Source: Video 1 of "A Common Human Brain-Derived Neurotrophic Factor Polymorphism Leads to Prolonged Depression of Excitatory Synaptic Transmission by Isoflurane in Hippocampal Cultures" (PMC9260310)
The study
The authors image vesicle exocytosis in cultured hippocampal neurons and test how the anaesthetic isoflurane, the growth factor BDNF and a common BDNF variant affect it.

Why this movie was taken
To show the live exocytosis assay. Cultured rat hippocampal neurons, about 16-18 days in vitro, carry a pHluorin reporter (green), which is dim inside acidic vesicles and brighter when exposed to neutral pH outside the cell. By file order the reporter is vGlut-pH (glutamate synaptic vesicles), but the only available caption, for Movie S2, describes BDNF-pH (BDNF vesicles), so the reporter is unsure. Co-transfected mCherry is not seen in the frames. The stimulus is tetanic: 16 bursts of 50 action potentials at 50 Hz, every 2.5 s. Whether isoflurane is present is not stated for this file; the Movie S2 caption says control buffer. Single panel. Recordings in the paper last about 2 min, with a 5 s baseline; the frame interval is given as both 50 ms and 10 Hz. No clock or scale bar is visible.

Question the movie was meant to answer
Does the green fluorescence change during the recording, and if so where and when?

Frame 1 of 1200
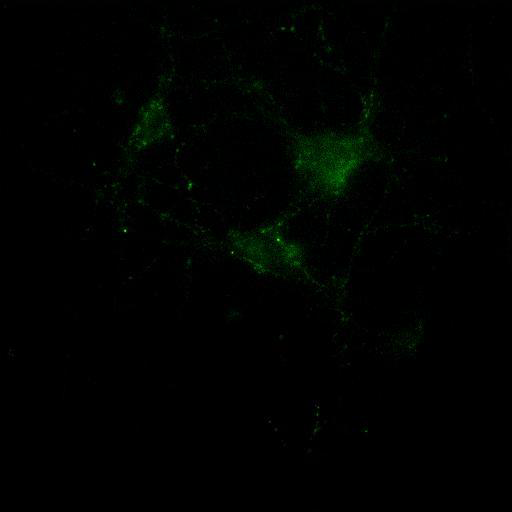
These are hippocampal neurons in a mature culture, old enough to have formed working synapses, and they carry pHluorin in the lumen of secretory vesicles. The vesicle's proton pump keeps that lumen near pH 5.5, where pHluorin is protonated and largely dark. When calcium entering during action potentials drives SNARE-mediated fusion, the lumen meets neutral medium and the reporter brightens; it dims again after endocytosis and reacidification, or if released cargo diffuses away. The tetanic bursts will test that step. If the reporter is vGlut-pH, the response should come mainly from glutamatergic boutons; if BDNF-pH, from sparser dense-core vesicles, which generally need prolonged firing to fuse.

The neurons now appear to be at rest, presumably in the 5 s baseline, so most vesicular reporter should be quenched. Three cell bodies and a fainter fourth glow diffusely, probably from reporter in the near-neutral ER and early Golgi, with some at the cell surface. Their processes are only faintly traced, dotted with weak puncta and a few bright ones. Those bright spots could be surface-stranded reporter, poorly acidified organelles or spontaneous fusion; a single frame cannot separate these, and brightness here does not by itself mean release.

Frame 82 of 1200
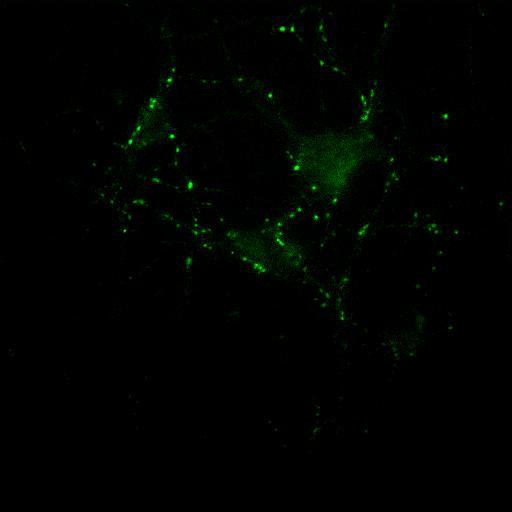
The neurons' boutons have begun releasing, and release follows the bursts. Vesicles fuse faster than their membrane is retrieved and reacidified, so unquenched pHluorin builds up on the bouton surface. After slight dimming at rest, probably bleaching, the puncta start to brighten together near frame 50, climb until about frame 62, slip back a little, then climb again from about frame 75. At 10 Hz that is a rise lasting about a second at 5 s and another 2.5 s later, as one-second bursts should give, so frame 82 falls within the second burst. About 85% of the sites that become bright already respond to the first burst. They lie in strings along thin processes and around the cell bodies, as en passant boutons would.

The cell bodies' diffuse signal weakens slightly, perhaps from bleaching, as expected if that reporter sits in neutral ER and Golgi. Several spots that were faint at rest, including the neighbouring pair on an upper process, brighten in place, so they were probably boutons already carrying some surface reporter; a few others do not respond. So fast and widespread a response favours vGlut-pH over BDNF-pH, without proving it.

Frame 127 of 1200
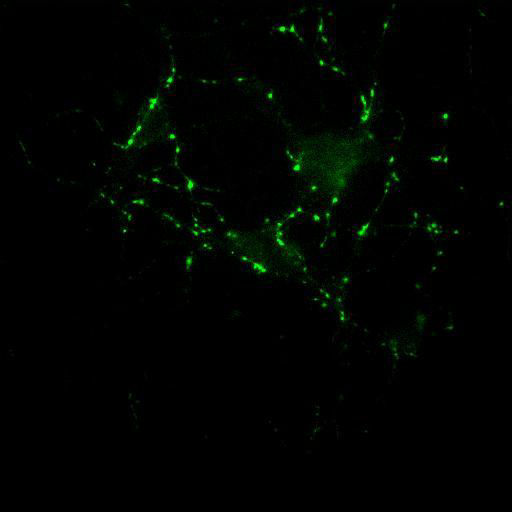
The boutons keep adding vesicle membrane to their surface faster than they retrieve it, and some of the exposed reporter now seems to be escaping along the axon. Puncta climb until about frame 87, dim slightly to frame 97, climb again from about frame 100 to 113, dim slightly, and are rising once more at frame 127. These are bursts two, three and four at 10 Hz. Between bursts the boutons lose only about a fifth of what the last burst added, so retrieval and reacidification undo little of the gain within one cycle.

By frame 127 the axon shafts between boutons have nearly doubled in brightness, joining beads into continuous threads, and faint distal axons emerge. The shafts hold almost level while the boutons dip between bursts. Newly fused vesicle proteins probably diffuse sideways out of the boutons, although fusion along the shafts could contribute. A membrane-anchored reporter such as vGlut-pH explains this more easily than soluble BDNF-pH, which could disperse into the medium. The cell bodies dim by about a tenth, so the response remains axonal.

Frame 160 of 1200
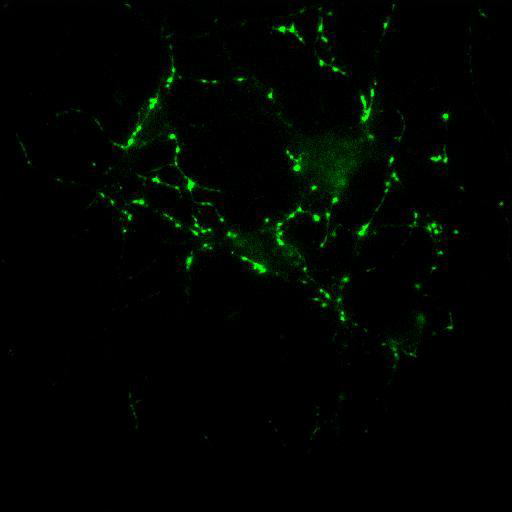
The boutons are still exposing more reporter than they recover, and each burst still releases strongly. Burst four carries them up to about frame 138, they dip slightly, and burst five, starting near frame 150 at 10 Hz, lifts them sharply again by frame 160. Sites well below the display limit gain about as much with each of these bursts as with the first, so the readily used vesicles are not yet running out there. The brightest boutons gain less than at first, but they are approaching the limit, which hides further gain. None of the main strings fades.

The axon shafts gain more than half again. A forked branch beside the large bouton fills in, and beads along the neighbouring axons merge into threads. After burst four the shafts hold or creep up while the boutons between them dip. This supports vesicle proteins spreading along the axonal membrane as fusion replenishes them, although fusion along the shafts remains possible. The cell bodies do not brighten, so the added reporter is still axonal.

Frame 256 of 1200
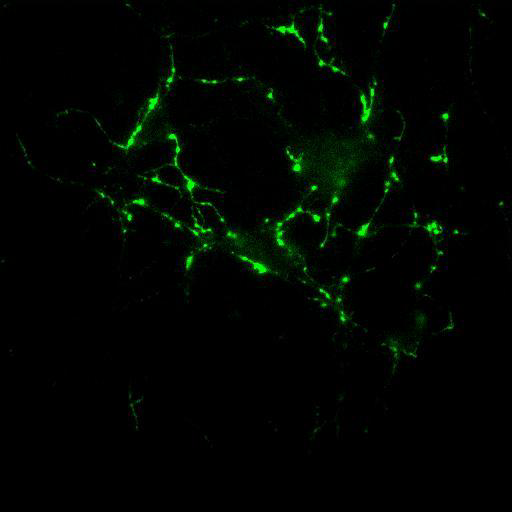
The boutons approach a plateau: each burst now adds less, until fusion is nearly balanced by retrieval, reacidification and loss of reporter into the axon. Steps near frames 175, 200, 225 and 250, bursts six to nine at 10 Hz, continue but shrink. In boutons well below display saturation, the gain per burst falls from about its early size at burst five to about a sixth of that at burst nine, close to what is lost before the next burst. Stimulation has therefore not stopped; fewer labelled vesicles may be left to fuse, or retrieval may have caught up. Only the brightest sites are at the display limit, so saturation does not create the plateau. A few isolated puncta dim slightly.

The axon shafts keep gaining, by about half over the interval and fastest before frame 192. The forked branches thicken into continuous threads, and a looping distal axon and a link between two bouton clusters fill in. This filling beside levelling boutons suits membrane-bound reporter spreading sideways, although fusion along the shafts is not excluded. The cell bodies dim slightly or hold level, so the gain remains axonal.

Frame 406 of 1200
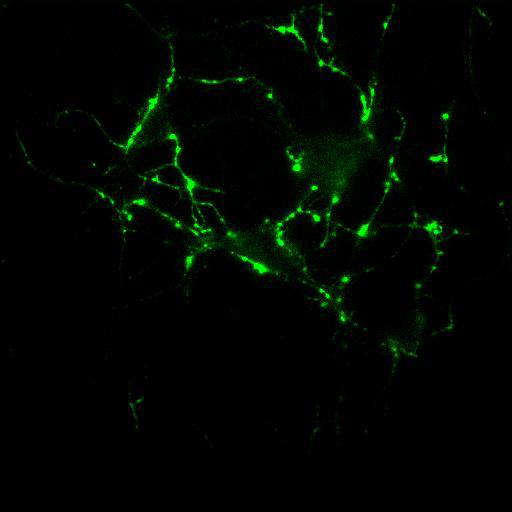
The boutons remain in near steady state while exposed reporter continues to even out along the axons. They are still being driven: at 10 Hz, bursts ten to fifteen each lift the small boutons by only a few per cent, and about as much is lost before the next burst, so fusion and removal run side by side rather than having stopped. Individual sites drift in both directions. About a third gain over the interval and a quarter fade, including several smaller puncta on the string below the far-side bouton cluster. In the fading sites retrieval, reacidification and sideways escape probably exceed new fusion, and bleaching could also contribute.

The axon shafts gain about 15%, slowly. Faint links to the large bouton become more continuous, the thread feeding the forked pair beside the largest cell body joins up, and thin distal axons extend as connected lines. Gain between boutons as some boutons weaken fits lateral spread of membrane-bound reporter better than new release alone, but does not exclude shaft fusion. The cell bodies show no consistent change.

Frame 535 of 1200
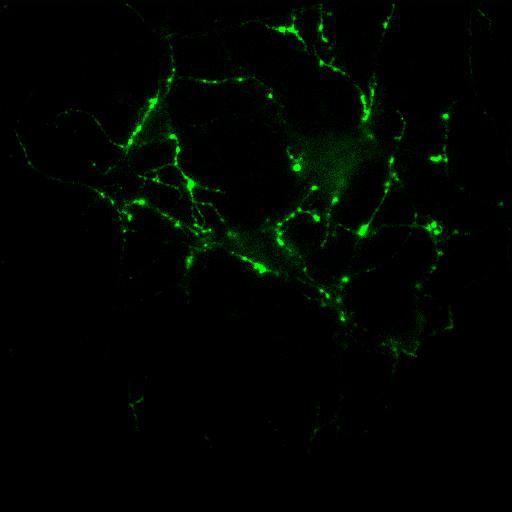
The axons have started to recover: retrieval and reacidification now outpace fusion, so exposed pHluorin is being quenched again. The sixteenth and last step rises from about frame 421 to 435, as the final burst should at 10 Hz. No further step follows, and the signal falls smoothly from about frame 437, within a second of the burst's end. That timing ties the plateau to continued firing. Endocytosis is probably the slow step: in mouse hippocampal neurons VGLUT1-pHluorin decays with a time constant of about 15 s after a 60 s train (PMC9355605).

The axon shafts and the smaller boutons have each lost about a quarter of their gain by frame 535. The forked threads below the large bouton break back into fine beads, and distal axons and small puncta fade. Shaft reporter may be internalised locally or diffuse back to boutons for retrieval. The largest boutons still look bright, largely because display saturation hides their early loss. The abrupt turn and the speed of the fall exceed the slow dimming of spots that never responded, so bleaching alone does not explain it. Recovery is still far from complete.

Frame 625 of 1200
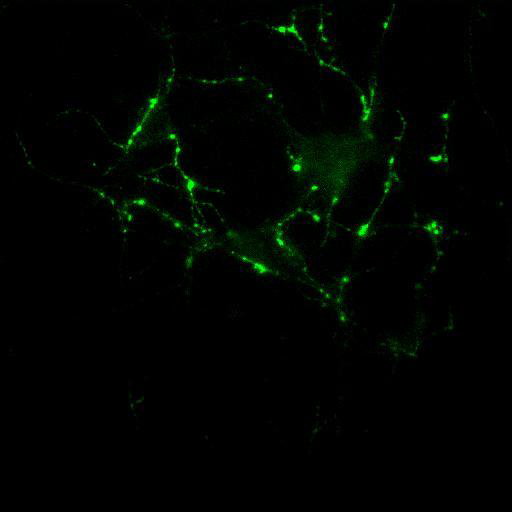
The axons are still clearing exposed reporter slowly, and recovery now shows in the boutons as well as the shafts. The small boutons go from about three quarters of their gain to half. Those on the string below the far-side cluster and beside the lower cell body dim and shrink in place, and an isolated punctum at the field edge loses more than half its brightness. The forked threads and distal axons also fade further. The loss is gradual, with no new steps, so any remaining fusion is too weak to offset it.

At 10 Hz this is roughly 10 to 19 s after the last burst ended. Such a slow tail fits endocytosis, probably backed up by the large amount of membrane added during the tetanus, rather than faster reacidification. The largest boutons shrink only slightly and may have more membrane to retrieve, though display saturation could mask their loss. The largest cell body brightens slightly while the other two dim by less than a tenth, so bleaching is too slow to explain the axonal loss. Dimming alone cannot separate reporter retrieval from its dispersal along the axon or, for soluble BDNF-pH, into the medium.

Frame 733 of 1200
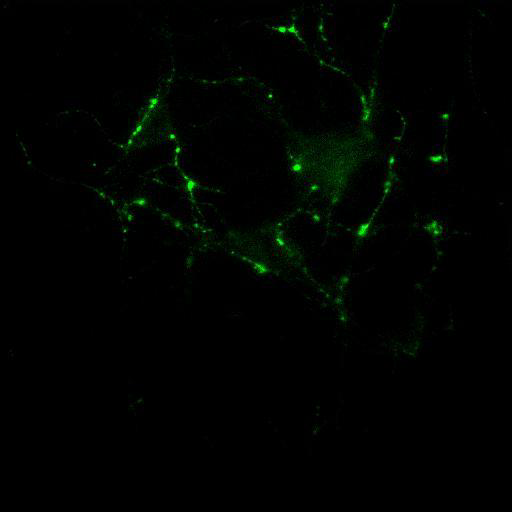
The axons are still retrieving and requenching reporter, and even some large release sites now show clear recovery. The bouton cluster on the far-side axon loses its sharp bright cores, and the string below it fades to a few weak beads. The looping axon above the lower cell body thins to separate boutons, while the forked threads below the large bouton nearly disappear. The loss is steady, without any new steps, about 19 to 30 s after the last burst ended if recording is at 10 Hz, so compensatory endocytosis probably remains the limiting step. Small boutons are down to about a third of their gain.

Recovery is uneven. The large bouton above the fork loses about a tenth, and the spot beside the largest cell body does not visibly change; they may hold long-lived surface reporter or retrieve more slowly, though the spot is still at the display limit. The largest cell body holds nearly level and the lower one dims by about a tenth, far less than the small boutons, so uniform bleaching does not explain the axonal loss.

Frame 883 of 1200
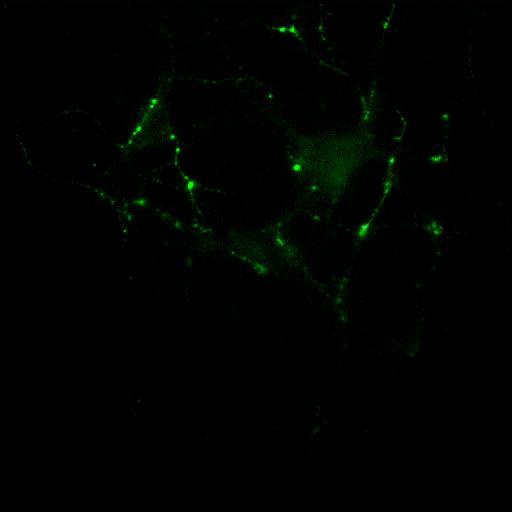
The axons are still requenching or losing exposed reporter, but more slowly, and recovery is sorting their release sites into fast and slow groups. The small boutons beneath the largest cell body and the string beyond the lower cell dim gradually, and the axon looping between these two cells breaks into barely visible beads. The forked processes entering the top of the largest cell also lose much of their signal, with no new steps. At 10 Hz this is about 30 to 45 s after the last burst ended, still consistent with slow endocytosis.

The slow group loses little. The spot beside that cell body and the upper pair dim by less than a tenth, and the large bouton above the fork by about a tenth. The neighbouring axon's terminal swelling has begun to recover, losing about a fifth. The upper pair was visible at rest, but at only about an eighth of its present brightness, so a standing surface pool explains little of its signal; most was gained during firing and awaits retrieval, or sits in poorly acidified vesicles. The cell bodies change by only a few per cent, so neither uniform bleaching nor a field-wide focus shift readily explains the faster loss elsewhere.

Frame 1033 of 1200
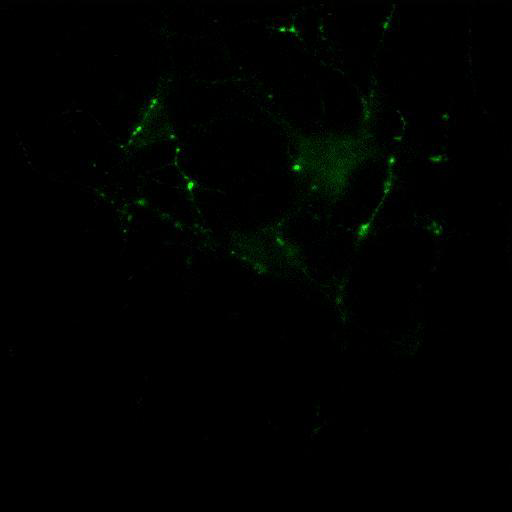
The axons are finishing a slow recovery: retrieval and reacidification, perhaps with some dispersal, are removing most of the exposed reporter from the small release sites, which keep under a tenth of their gain. The loss stays gradual, with no new steps. The outlying axon loop all but disappears, the string beyond the lower cell thins to a few weak beads, and a punctum under the largest cell body nearly vanishes. At 10 Hz this is about 45 to 60 s after the last burst ended, a long tail for endocytosis even after heavy firing. Spots that never responded also keep dimming, so bleaching probably adds to it.

The slow sites now yield clearly. The upper pair loses about a quarter and the neighbouring axon's terminal swelling about 30%, while the large bouton above the fork loses about 15% and the spot beside the largest cell body only a few per cent. These sites had carried more signal, much of it above the display limit, so their recovery appears late. The cell bodies dim by a few per cent, consistent with slight bleaching.

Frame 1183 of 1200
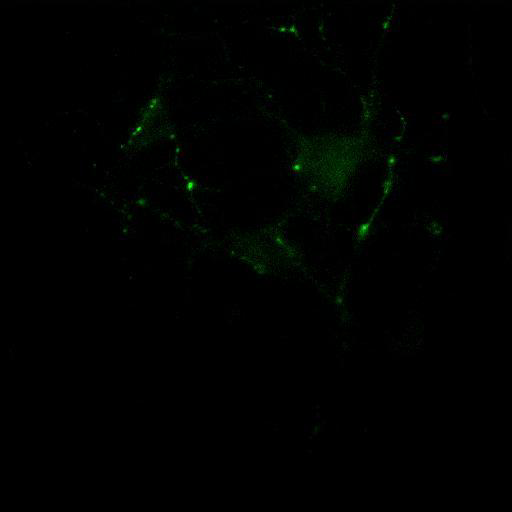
The axons are near the end of their recovery: small boutons keep only about 4% of their gain, so most seem close to a new resting level. The string beyond the lower cell body, the puncta under the largest cell body and the outlying bouton cluster dim a little more, gradually and without new steps. At 10 Hz this is about 60 to 75 s after the last burst ended, and 1200 frames would then last 2 min, as the paper states, which supports that rate.

The slow sites are still falling. The upper pair loses about 30%, and the spot beside the largest cell body, long held at the display limit, loses about a quarter. The large bouton above the fork and the neighbouring axon's terminal swelling lose about a tenth but stay bright. They may be retrieving very slowly, or hold stranded surface or poorly acidified reporter that is merely bleaching; only acid quenching or an ammonium pulse would separate these. The cell bodies dim by about 5%, so bleaching is small but present here.

Over the whole recording, reporter exposure rose at axonal release sites in sixteen burst-sized steps, spread along shafts and then largely reversed, favouring vGlut-pH without proving it.

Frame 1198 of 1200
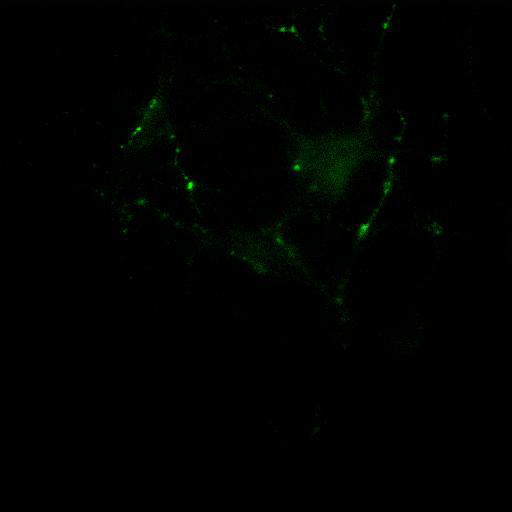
The neurons show no visible change over this interval. The boutons, axon shafts and cell bodies vary only within frame-to-frame flicker, and no site flashes and then fades as a strong spontaneous fusion would. At 10 Hz this is only about 1.5 s, ending some 77 s after the last burst. That is too short to tell a true resting level from the last part of slow retrieval, so the new baseline I suggested remains likely but unproven.

The large bouton above the fork, the neighbouring axon's terminal swelling and the spot beside the largest cell body still hold bright reporter, while most small boutons have dimmed. Exposed and internal, poorly acidified reporter would look the same here. The recording therefore shows axonal reporter rising during the presumed tetanus and slowly falling afterwards, but it cannot separate endocytosis from dispersal, nor settle whether the reporter is vGlut-pH or BDNF-pH.

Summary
Hippocampal axons release transmitter or peptide by fusing vesicles at boutons, then retrieve and reacidify the membrane. pHluorin reports the balance: exposure at neutral pH brightens it and acidification quenches it. The times below assume 10 Hz. The movie has no clock, but the boutons brighten in sixteen steps, 25 frames apart and starting near frame 50, just as sixteen bursts every 2.5 s after a 5 s baseline would at 10 Hz.

The axons stayed mostly dark until about 5 s. Boutons then brightened together with the first burst, gained about as much with each of the first five, and neared a plateau by about 25 s, when the small gain per burst was lost again before the next. Axon shafts filled 3–5 s later than boutons, probably as vesicle proteins spread sideways. Signal began falling at about 44 s, within a second of the last burst. Small boutons and shafts faded over the next minute, the small boutons with a time constant near 27 s, consistent with endocytosis and reacidification, though dispersal and bleaching could contribute. By 120 s most were near their resting level, but a few large sites stayed bright.

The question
Yes, the fluorescence changes, and the movie answers where and when clearly. It rises from about frame 50 at boutons strung along thin axons and around cell bodies, then along axon shafts, mostly in frames 100–220. It holds near a plateau to about frame 435, then declines to the end. Cell bodies show no matching rise.

The cause is partly answered. The sixteen steps tie the rise to burst-driven exocytosis, although no stimulus mark is shown. Dimming cannot separate retrieval from dispersal, and the reporter is not identified. In the study's BDNF-pH movie the puncta brighten more modestly and gradually over the same train, so the large, immediate response here favours vGlut-pH without proving it. Isoflurane's effect cannot be judged.

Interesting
One axon stays bright to frame 1198, although it was almost dark in frame 1, so its signal is newly gained. Some sites along it keep 60–70% of their gain when a typical site keeps almost none, and they fade no faster than spots that never responded, which suggests bleaching with little retrieval. Its terminal swelling does lose more than half its brightness. Retrieval may stall, or internalised vesicles may fail to acidify. The persistence is clear, the cause uncertain; acid quenching followed by ammonium would separate them.

Shafts keep filling while boutons level off, and hold steady or rise slightly when boutons dip between early bursts, suggesting that vesicle proteins escape. I am moderately confident: shaft fusion could look similar, and in other hippocampal cultures labelled synaptobrevin spread into axons only to a limited extent (PMC6533288). Photobleaching one shaft and watching recovery from its neighbours would test this.

The largest cell body dims by about a quarter during the train, regains about 8% by frame 650, then fades again. Spots that never responded dim at least as much during the train, so bleaching can explain the fall but not the regain. Firing could acidify the cytosol and, with it, the ER, recovering afterwards. Confidence is low, because focus or display processing could do this; raw intensities, a cytosolic pH sensor and a pH-insensitive ER marker would test it.

